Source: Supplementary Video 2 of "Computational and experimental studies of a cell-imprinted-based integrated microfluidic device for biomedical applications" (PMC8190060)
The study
The authors build a PDMS chip with 128 parallel microchannels to place cells in regular lines, for making cell-imprinted culture surfaces. They use computational fluid dynamics to choose injection conditions before working with cells.

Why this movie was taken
It sets a simulation beside a real injection under matched conditions. Top: computed cell trajectories (2D creeping flow with particle tracing, COMSOL); blue dots are the simulated cells, axes in mm. Bottom: light microscope video of about the same chip region, with SW1353 cells (average diameter 12 µm) suspended in culture medium, no fluorescent marker mentioned. Both show branching channels joined to parallel microchannels 40 µm wide. Conditions: 1,380,000 cells in 170 µl medium, syringe pump at 2.12 ml/h. Experiment recorded at 30 frames per second and animation made at the same rate; no clock or scale bar is visible in the frames supplied, and the playback speed of this file is not stated.

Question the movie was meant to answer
How do injected cells move and distribute through the channels, and how do the simulated and filmed movements compare?

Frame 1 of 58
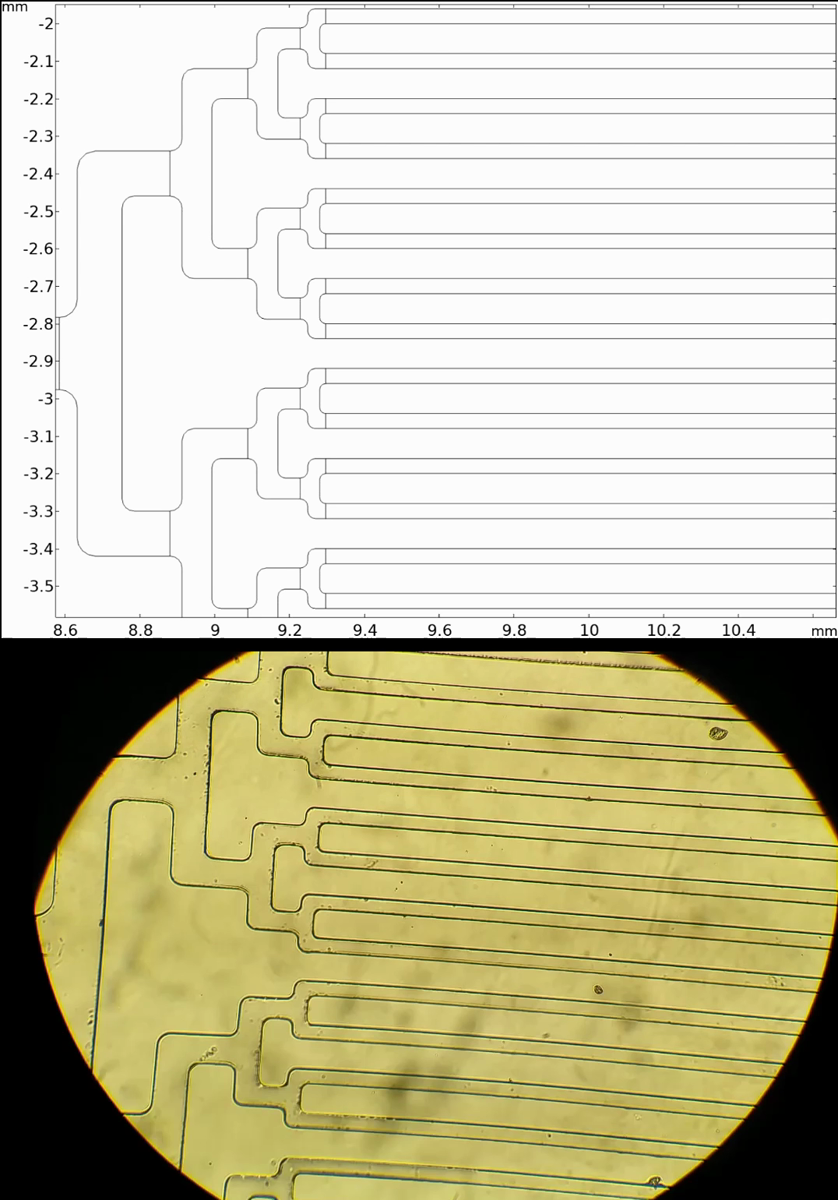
SW1353 cells, a human chondrosarcoma line that normally attaches and spreads, are here in suspension, where such cells round up and are carried passively by the medium. At about 8 million cells per ml they fill less than 1% of the volume, so most should travel singly unless they stick together. In creeping flow, viscosity dominates: each cell follows its local streamline, and at every fork the branch it enters depends mainly on its position across the channel and on how the flow divides. A 12 µm cell spans nearly a third of a 40 µm microchannel, so it can pass without squeezing, but its size and contacts with walls or neighbours may make it depart from the computed path. The experiment asks whether repeated branching shares cells evenly among the parallel lanes, as cell-imprinting needs.

At this moment the system is essentially unloaded. The model contains no cells, and the real channels carry no recognisable stream of them. A short chain of rounded bodies lies at a fork in the lower branch; it is probably a few early or leftover cells, though debris is possible. Other specks, some on the PDMS between channels, cannot be flowing cells. One frame cannot show whether medium is already moving.

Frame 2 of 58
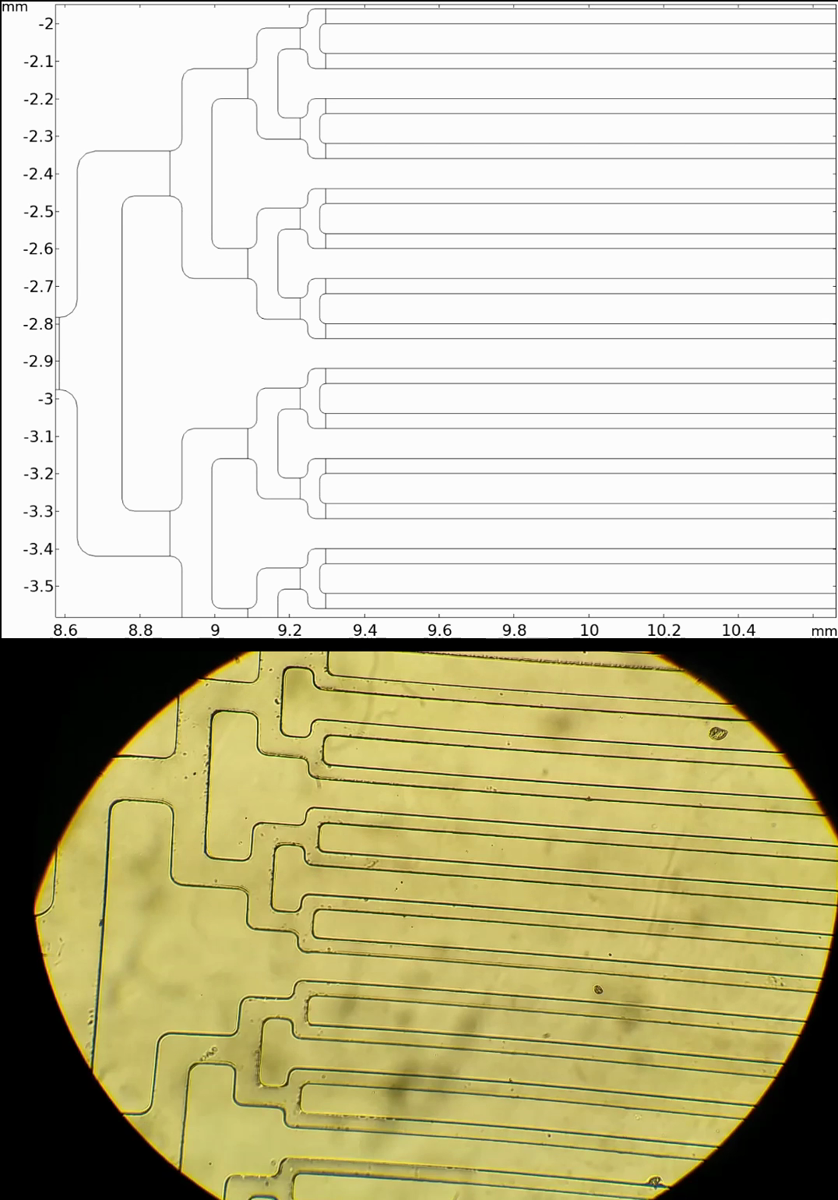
No cells arrive in this interval: the model is still empty, and no stream of SW1353 cells has entered the filmed branches or microchannels. The short chain of rounded bodies keeps its place and shape at the lower fork, and the specks along the channel walls also stay put.

That stillness says these bodies are not being carried by moving medium. At 2.12 ml/h shared among 128 lanes, medium should move at roughly millimetres per second if the channels are some tens of micrometres deep (the depth is not given here), so a free cell in flow would quickly leave the field. Three states remain open: the bodies are stuck in moving medium, they rest in still medium, or these channels are still dry and filled with air, with no medium yet to move them. The frames do not separate these, but the chain is better read as leftover or stuck material than as the front of the injected suspension.

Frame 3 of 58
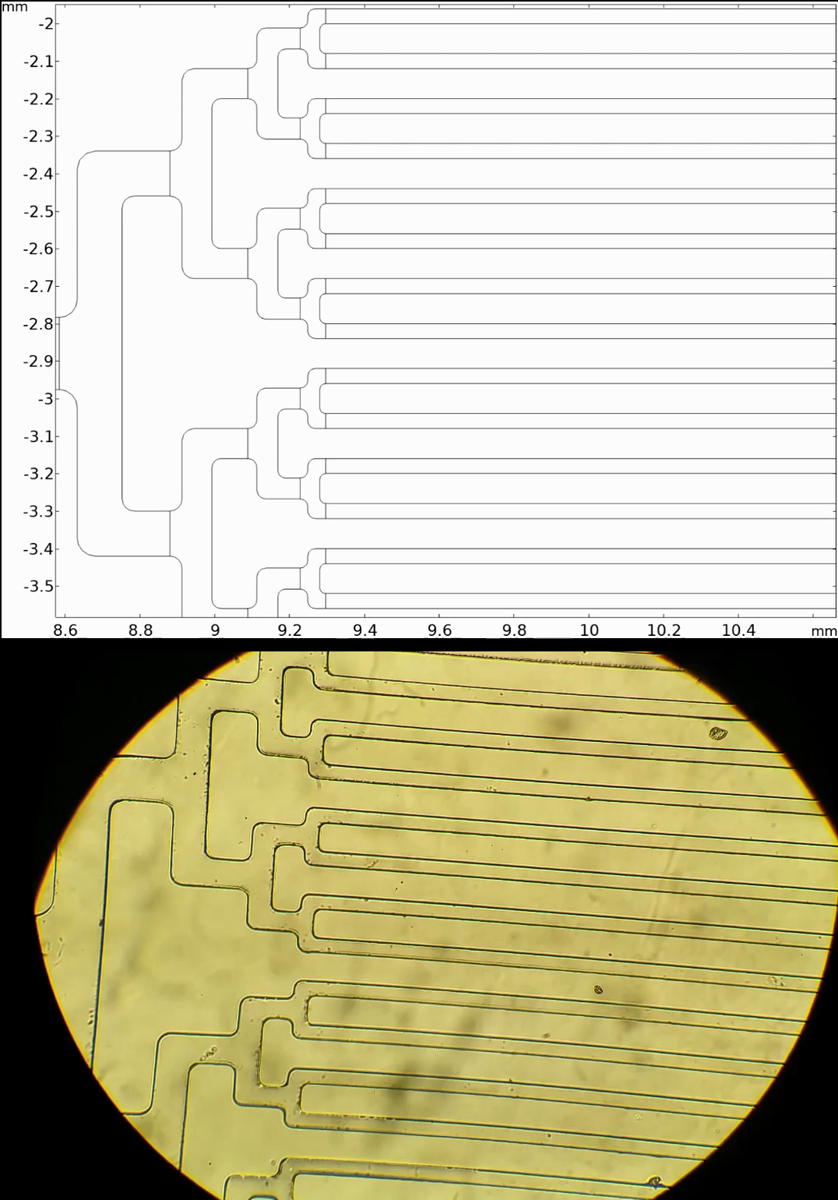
No SW1353 cells enter over this interval. The simulated network is still empty, and the filmed branches and microchannels carry no new rounded bodies. The short chain at the lower fork keeps its position, orientation and spacing, so nothing shows medium pushing, rotating or breaking it up.

This extends the still baseline and adds some weight to the view that the chain is leftover or held material, though it cannot tell an attached chain in moving medium from a loose one in still medium or one lying in a dry, air-filled channel. The specks lining the channel walls are equally fixed, so they should not be counted as delivered cells once the suspension arrives. How cells divide at the forks, and whether they follow the computed paths, remains untested.

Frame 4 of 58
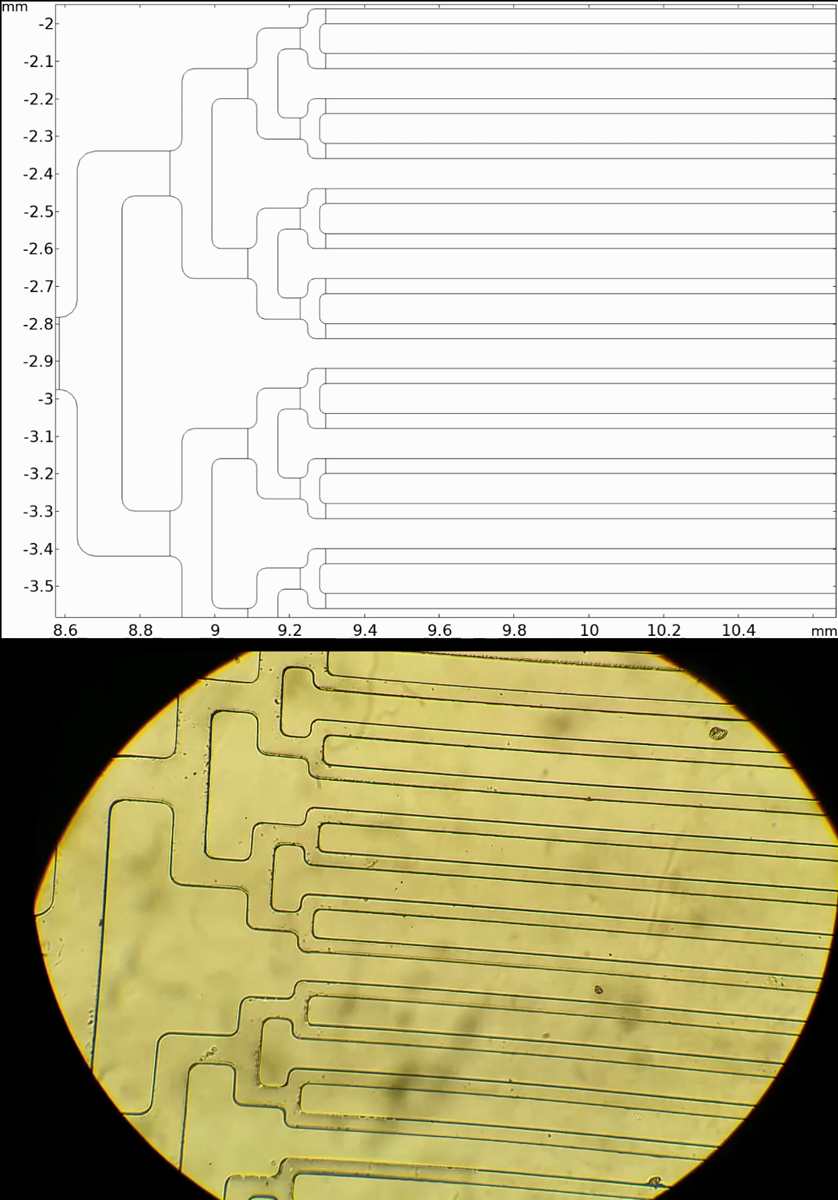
The system stays unloaded: no SW1353 cells have reached the simulated branches, and no new rounded bodies have entered the filmed forks or microchannels. The short chain at the lower fork keeps its place, orientation and spacing against the nearby wall, and the specks lining the branch walls stay fixed too, so nothing here reports moving medium.

With both panels still empty, the model and experiment agree only on their starting state, and the movement of cells has not yet been tested. The chain does occupy part of a branch that later cells may have to pass. If it is stuck there, it could deflect or catch them, something a model of an unobstructed channel would not predict. That is a possibility to check once cells arrive, not something seen yet.

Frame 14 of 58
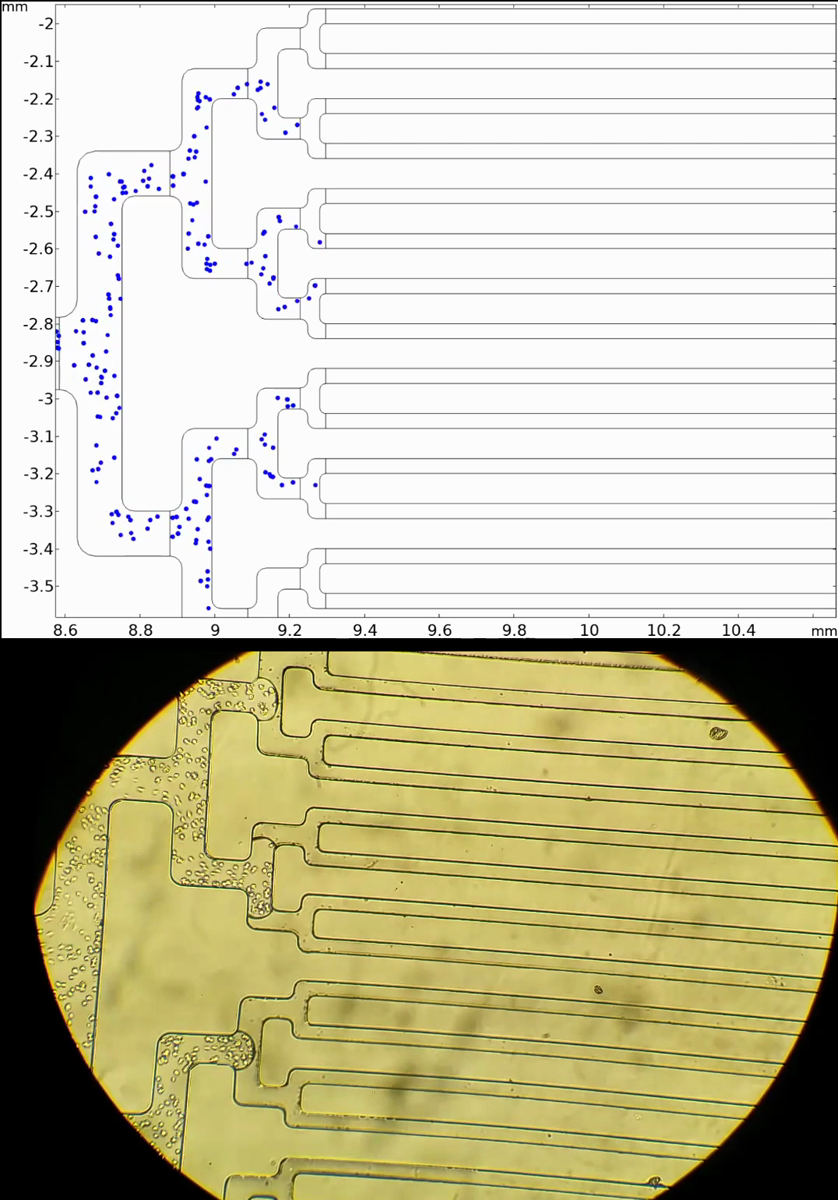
The SW1353 suspension has arrived, and its cells travel behind an advancing curved front that is most likely an air–medium meniscus, so these channels were probably dry until now. The front came in through the inlet at about frame 5 and split in two against the facing wall. It has since swept over the fork where the stationary chain lay, and the chain can no longer be told apart from the injected cells.

The cells are rounded, mostly single or in small groups, as expected for unattached cells. They look crowded in the leading segments, possibly because faster midstream cells catch up with the slower meniscus. The front bulges toward the empty side, as expected on water-repelling PDMS, where capillary resistance can hold it at a widening fork. The middle branch has already split both ways, while the fronts above and below it still bulge at their forks.

Simulated cells enter slightly later, at about frame 7, and take the same branches but spread out singly; a few have already reached the microchannel entrances. With apparently no meniscus in the model, nothing holds them back, whereas real cells have not reached the lanes in view.

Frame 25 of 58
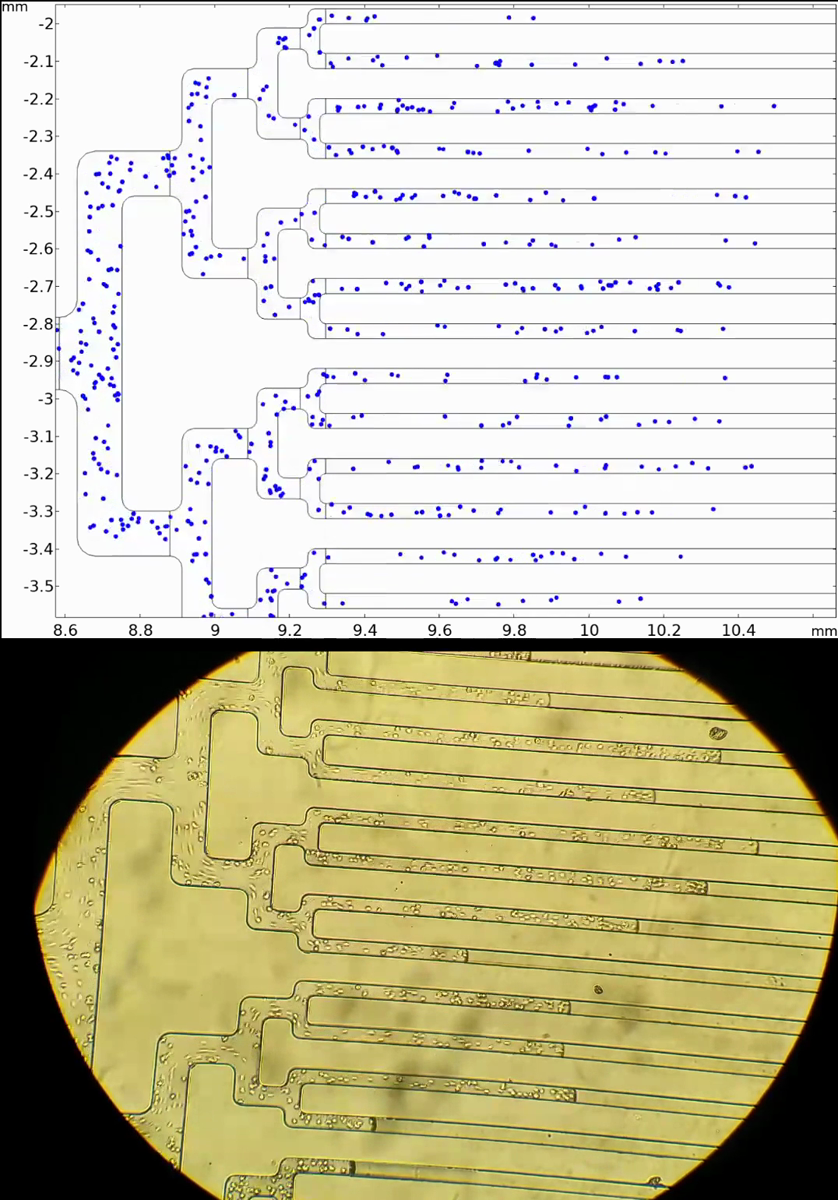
The medium has broken through every fork in view and is filling the microchannels, each lane behind its own meniscus, with SW1353 cells strung out behind it. Fronts stalled at the lane mouths at about frames 16–19, then gave way lane by lane over a few frames. Cells pack densely behind several fronts and are sparser upstream, which supports the idea that midstream cells overtake the meniscus and collect there.

The lanes fill unevenly, from about 0.2 to 1.3 mm. A delay at the forks explains only part of this: the fastest fronts start at 150–200 µm per frame and slow as their lanes fill, while the two lowest lanes entered at about the same time as others yet creep at roughly 30–50 µm per frame, so something local resists them. Most cells in the wide branches now streak along the flow, probably motion blur from faster flow once the lane-mouth fronts gave way. A few stay round and fixed, as at the upper fork since about frame 20, so the first cells are already being held on channel surfaces.

Simulated cells have also entered every lane, with more even leading positions (about 0.8–1.4 mm) but unequal numbers. The model reproduces the routes and some uneven loading, but not the crowding, stalling or early holding.

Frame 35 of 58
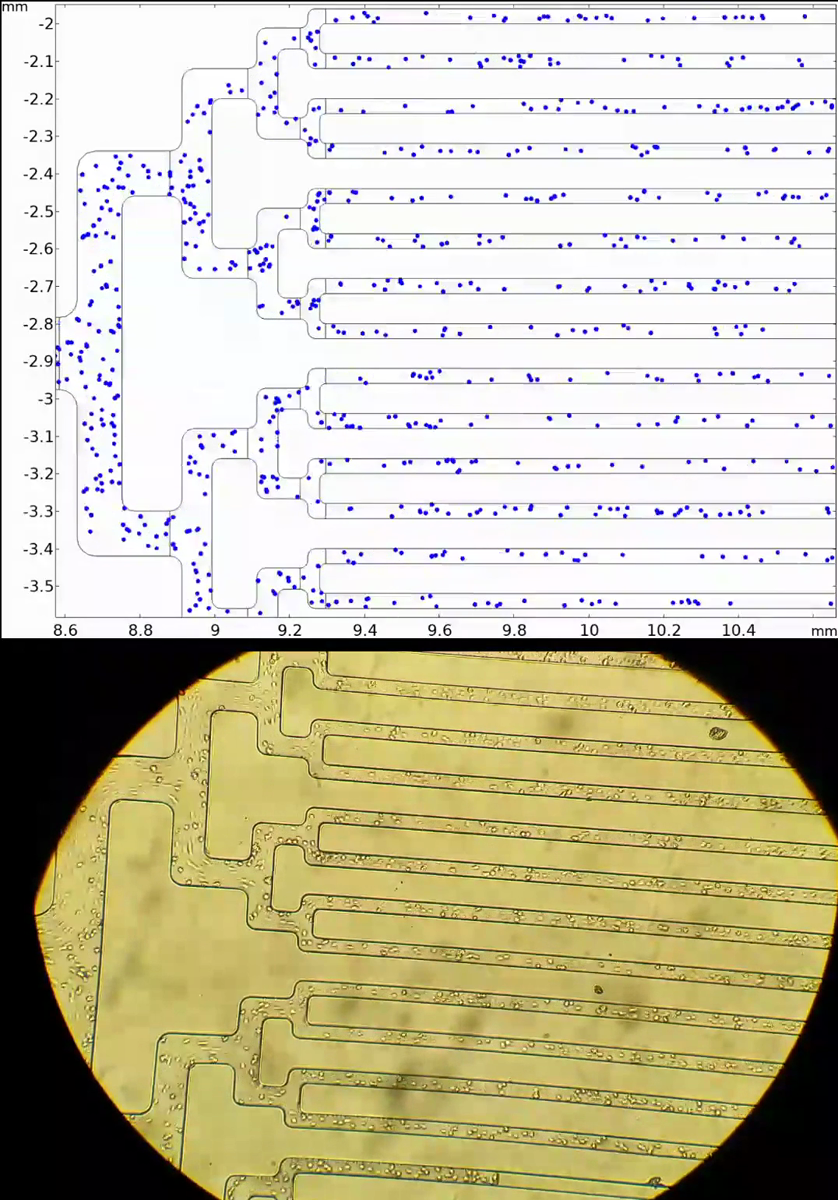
The medium has pushed its menisci past the far edge of the view in nearly every lane, carrying many of the crowded leading cells along. The passing fronts also leave SW1353 cells behind: in every measured lane some rounded cells stay at one spot from soon after the meniscus passes, often against a wall, while others flow by. The filmed loading therefore mixes travelling and held cells, whereas simulated cells, also spread to the far edge in unequal numbers, all keep moving.

The lowest visible lane still has its meniscus in view, packed with cells. It crept at about 30 µm per frame until about frame 30, far slower than most neighbours, and is now speeding up to about 65 as it leaves a stretch whose interior looked darker even before filling. A shorter filled length should offer less viscous resistance, so crowding or length does not explain this well; a local difference in surface or channel height, and so in capillary resistance, is a better guess.

In the wide branches, many cells streak while others, often near walls or corners, stay round. Some of these, as at the upper fork, are held rather than just slow. A loose cluster sits at one middle lane's entrance, beside rounded cells fixed along its wall.

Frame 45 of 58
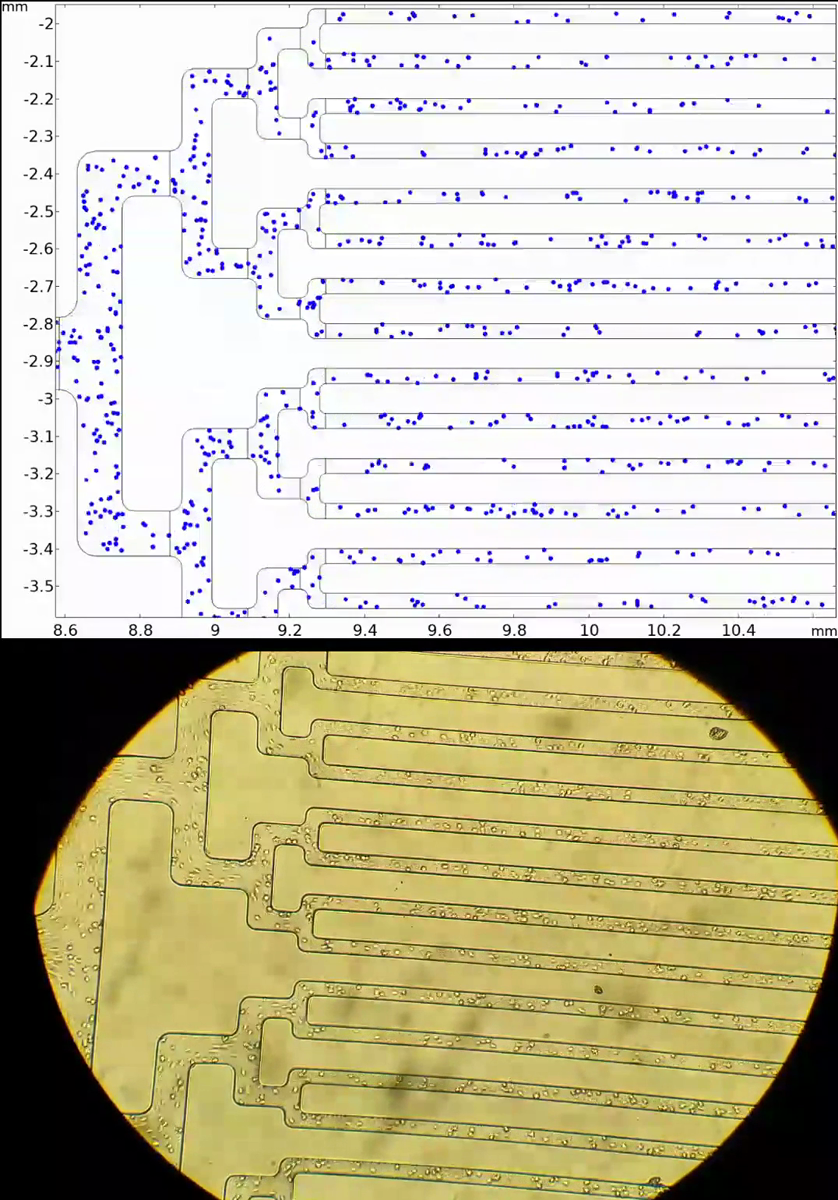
The network has reached sustained perfusion: medium carries SW1353 cells through every filmed lane, and no meniscus remains in view. The lowest lane's front sped up to about 100 µm per frame once past the stretch where it had crawled and left the view at about frame 40. That fits a local capillary barrier better than a blockage or cell plug.

Perfusion passes over a standing population of held cells. Rounded cells keep the same places in every measured lane, at the upper fork and in a row along the wall of the crowded middle-lane entrance, while others streak or travel by. They were probably caught by wall contact, settling or weak adhesion as the front passed; their round shape shows no spreading. None visibly closes a lane.

Travelling cells in most lanes move about 100–150 µm per file frame, close to the model's roughly 110. If file frames are the recorded 30 per second, both are near 3–4 mm/s, as the pump rate predicts for a channel about 40–50 µm deep. The model also keeps every lane loaded, and its counts shift, probably through random arrivals. The panels now agree on speed and broad distribution, but no simulated cell stays in place.

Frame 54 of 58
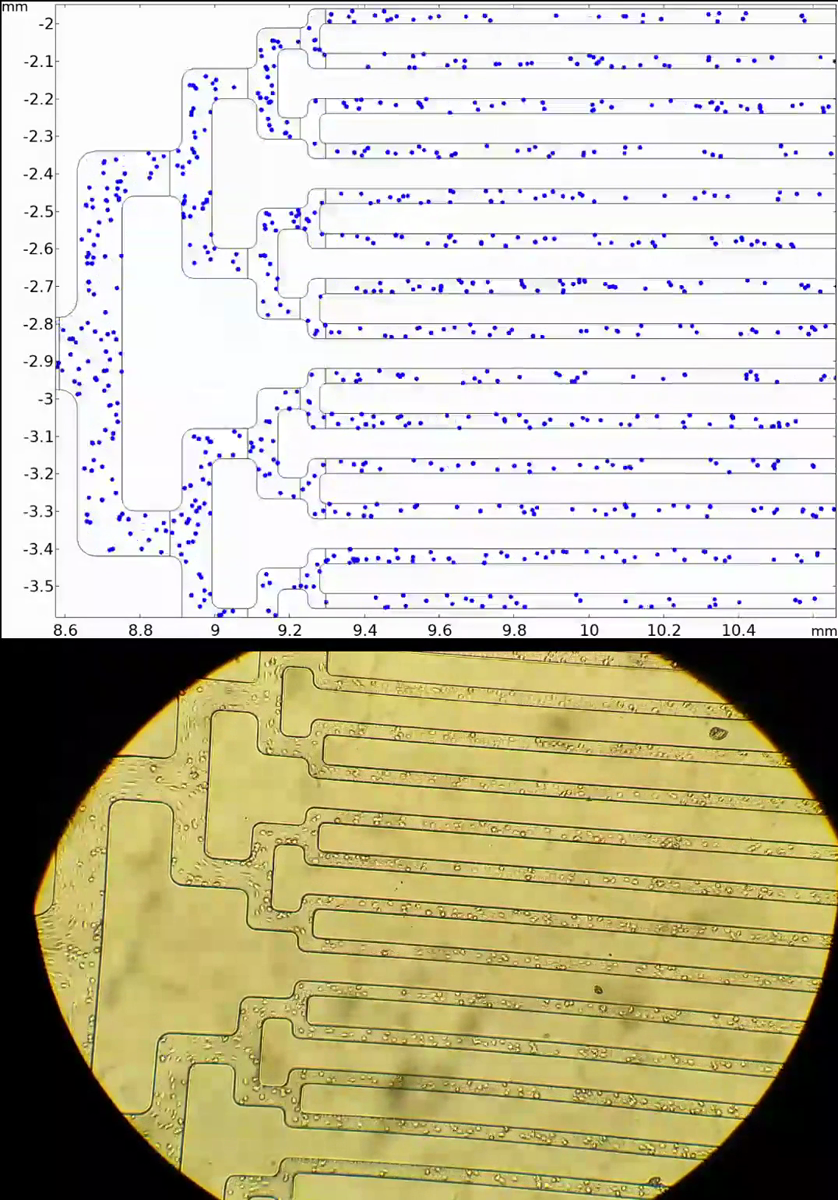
Perfusion continues at a roughly steady loading, but it does not renew all the cells in view. Medium keeps carrying SW1353 cells along every filmed lane, while a large minority of the lane cells, well over a hundred, have kept the same places since before the previous note. Most held cells neither leave nor gather into a lasting plug. At least one creeps along a lane at about 4 µm per frame, far slower than the 100–150 of its travelling neighbours, as if rolling or sliding on a surface.

Travelling cells stay fairly round in the lanes but mostly streak through the wide upstream branches. This probably reflects slowing as the network divides: in the model's geometry, total channel width rises from about 0.2 mm at the inlet to 0.64 mm across its 16 lanes, so at uniform depth mean speed should fall about threefold.

The small round group at the upper fork is still in place, and the row along the middle-lane entrance keeps the same cells in the same places, so both are held firmly enough to resist this flow for now. Simulated lanes stay populated while their counts shift; the panels agree on travelling cells, but the model has no held ones.

